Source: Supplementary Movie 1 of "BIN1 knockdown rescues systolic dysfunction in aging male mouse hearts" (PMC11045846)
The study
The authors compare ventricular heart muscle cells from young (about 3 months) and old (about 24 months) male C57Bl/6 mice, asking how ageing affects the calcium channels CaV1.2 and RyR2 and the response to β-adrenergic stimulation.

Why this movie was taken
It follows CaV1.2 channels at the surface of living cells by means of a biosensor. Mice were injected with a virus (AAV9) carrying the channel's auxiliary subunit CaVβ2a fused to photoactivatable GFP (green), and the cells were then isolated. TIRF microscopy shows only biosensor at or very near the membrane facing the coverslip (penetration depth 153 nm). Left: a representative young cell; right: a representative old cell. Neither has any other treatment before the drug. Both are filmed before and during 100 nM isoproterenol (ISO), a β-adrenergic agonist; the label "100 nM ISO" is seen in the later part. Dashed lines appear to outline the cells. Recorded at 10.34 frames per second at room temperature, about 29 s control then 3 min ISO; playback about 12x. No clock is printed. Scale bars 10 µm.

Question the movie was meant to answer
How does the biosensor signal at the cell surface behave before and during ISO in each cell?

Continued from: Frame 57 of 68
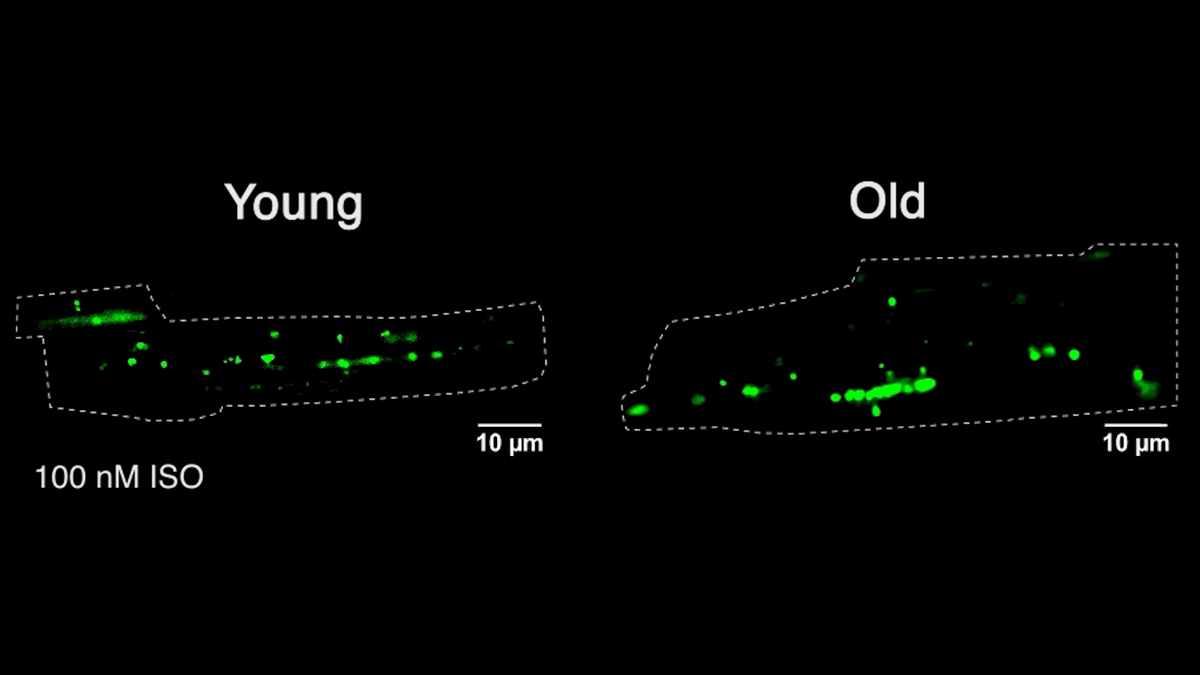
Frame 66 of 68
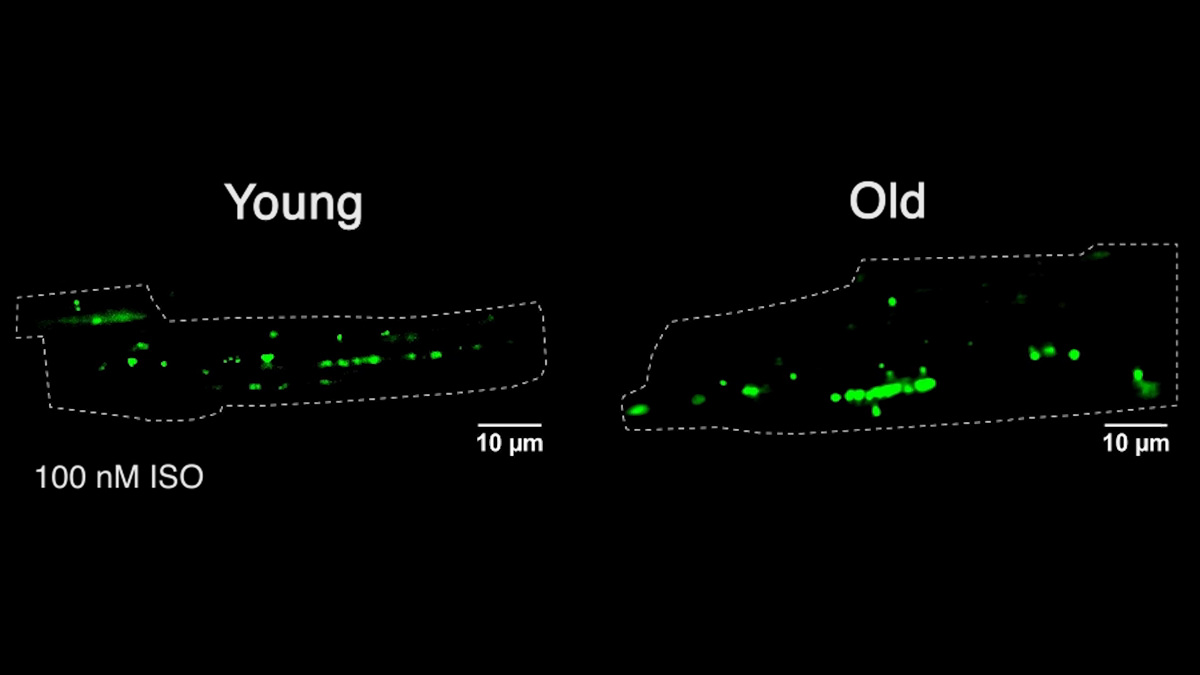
The young myocyte gains CaVβ2a along its lower side more than two minutes into ISO, at new positions. One faint spot turns into a bright, paired punctum, mostly within about three seconds, then holds. Further along, a diffuse streak condenses more gradually into a compact cluster that persists. Both lie about 1.5 to 7 µm from the lower-edge puncta that faded, where only weak signal had been seen, so they fit endosomes docking or fusing at fresh sites rather than refilling of the old ones. However, neighbouring lower-side spots strengthen at about the same moment while the diffuse upper-edge patches dim, so a slight roll of the cell could contribute; the steady compact upper puncta argue against a large one.

On the long-axis line, the elongated swelling resolves into distinct beads as the signal between them thins, suggesting that biosensor gathers at discrete sites or is lost between them. The compact punctum beyond them fades while its farther neighbour holds, and the band in the protruding end loses about a third of its signal. Overall, removal or bleaching outweighs the gains.

The old myocyte's chain and clusters stay put with no comparable gain, dimming only slightly, and it shortens briefly again.

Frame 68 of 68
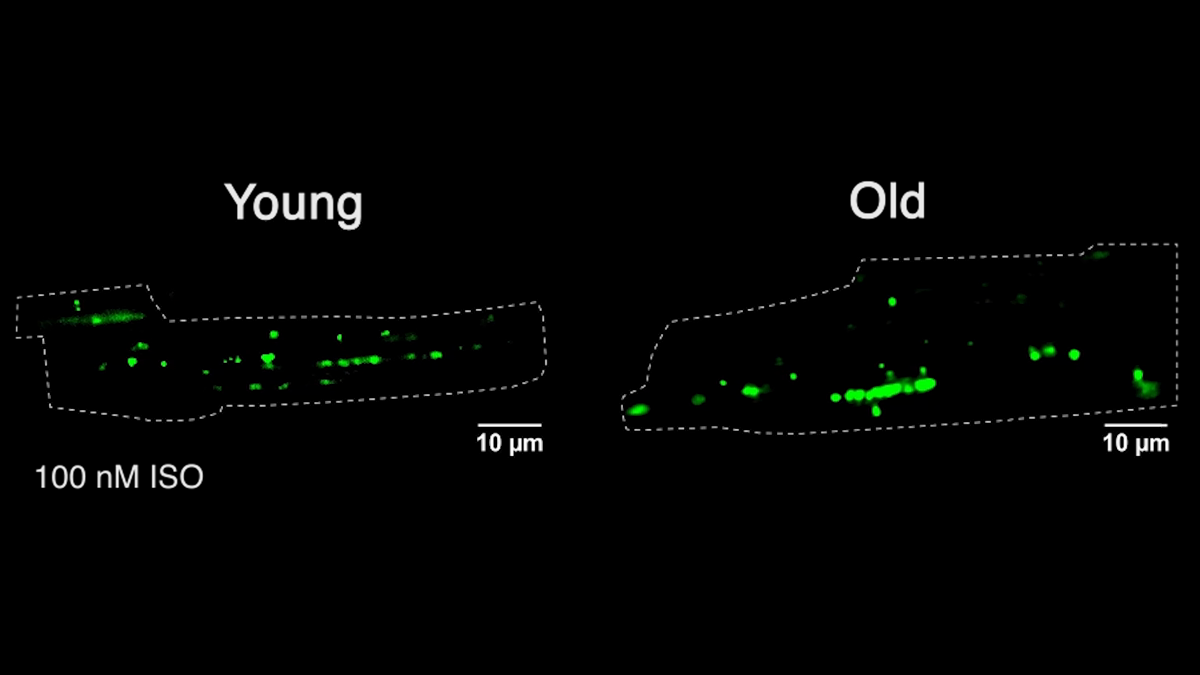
The movie closes with both myocytes nearly at rest over about six seconds. In the young cell, one compact upper punctum brightens and stays brighter, perhaps a small further delivery. The lower-side pair only flickers, and the beads on the long-axis line hold, so the biosensor gathered there has not dispersed. The old cell makes one more slight, momentary shortening.

Across the movie, the young cell repeatedly gained and lost CaVβ2a at discrete sites. Outside the band in its protruding end, displayed signal rose about 2.5-fold, then fell back to about twice its start. Gains under ISO fit PKA-driven endosomal delivery, but the rise began before the label and did not steepen at it, and TIRF signal does not prove insertion.

The old cell's chain and large clusters, present before ISO, kept their places while its displayed signal declined by about 40%. Its channels may already have been delivered to the surface, leaving little reserve to mobilise, or they may be retained in poorly recycling endosomes. The brightest cores are saturated on this display, but the saturated area of the chain shrank by nearly half, which argues against a large gain hidden there. One cell per age cannot settle this.

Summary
In ventricular myocytes, β-adrenergic drive acts through cAMP and PKA to open more CaV1.2 and, in earlier work on adult mouse cells, to send endosomal channels to the sarcolemma [PMC8197997]. CaVβ2a-GFP reports only the location of this pool near the membrane, not channel opening.

Before the ISO label (frames 1–20, about 60 s by frame number, against a stated 29 s), the young cell was already exchanging biosensor, and its net signal began rising at about frames 10–13. Puncta appeared near its lower edge and far end, and a swelling on its long-axis line began just before the label (frames 19–21). New puncta followed at about 1 min (frame 39) and 2 min (frame 57). The total levelled off near frames 42–49 and then fell, as the far-end punctum, the first lower-edge puncta and the band in the protruding end faded. By frame 68 the line had resolved into beads, and new puncta had formed along the lower side, near but not on the earlier sites.

The old cell's packed chain and large clusters kept their places throughout while its displayed signal fell steadily by about 40%, most in diffuse patches. After the label it also shortened briefly several times, first at frame 24.

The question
Largely answered for these two cells. At baseline, the young cell has sparse, changing puncta, and the old cell has larger, fixed clusters (frames 1 and 20). The young cell's signal outside its band rises about 2.5-fold, then falls back to about twice its start; in each nine-frame interval it gains 15–42% of its signal and loses 6–27%. The old cell gains only about 1% or less per interval and loses 4–9%.

The contrast in dynamics is clear. ISO as the cause is not: the young cell's rise has the same slope before and after the label and no untreated time control is shown. The rise does begin near the stated 29 s, so the label may be late. TIRF signal cannot prove insertion. Saturation is unlikely to hide a large gain in the old chain, whose saturated area nearly halved. One cell per age cannot establish an ageing effect.

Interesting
1. Sites on the young cell's line lie about 3.7 µm apart at frame 30, close to two resting sarcomeres, while its late beads and the old chain's lobes are about 2.3–2.7 µm apart, with one closer pair in the chain. CaVβ2a may gather at Z-lines or T-tubule mouths. Moderate to low confidence, as lobes merge. Test: co-image α-actinin or a membrane dye and measure periodicity.

2. The old cell's end clusters jump inward together for single frames (24, 50, 58, 63 and 67), by a few tenths of a micrometre at most, with no comparable event before the label. These are probably spontaneous contractions; ISO increases RyR2 leak and calcium waves in other myocytes [PMC3911966]. If so, the old cell may have sensed ISO although its biosensor hardly moved. Moderate confidence in the shortening, low in the cause. Test: calcium imaging with and without ISO.

3. Diffuse signal fades while the old cell's compact clusters persist. The young cell's steadiest puncta hardly dim for two minutes, so uniform bleaching is not the whole story, although the display clips bright and dim signal. The clusters may resist removal; some could instead be lipofuscin, as autofluorescence rises in myocytes of 24-month mice [PMC11938141]. Low confidence. Test: unsaturated traces, untransduced old cells, and a palmitoylation-deficient β2a.

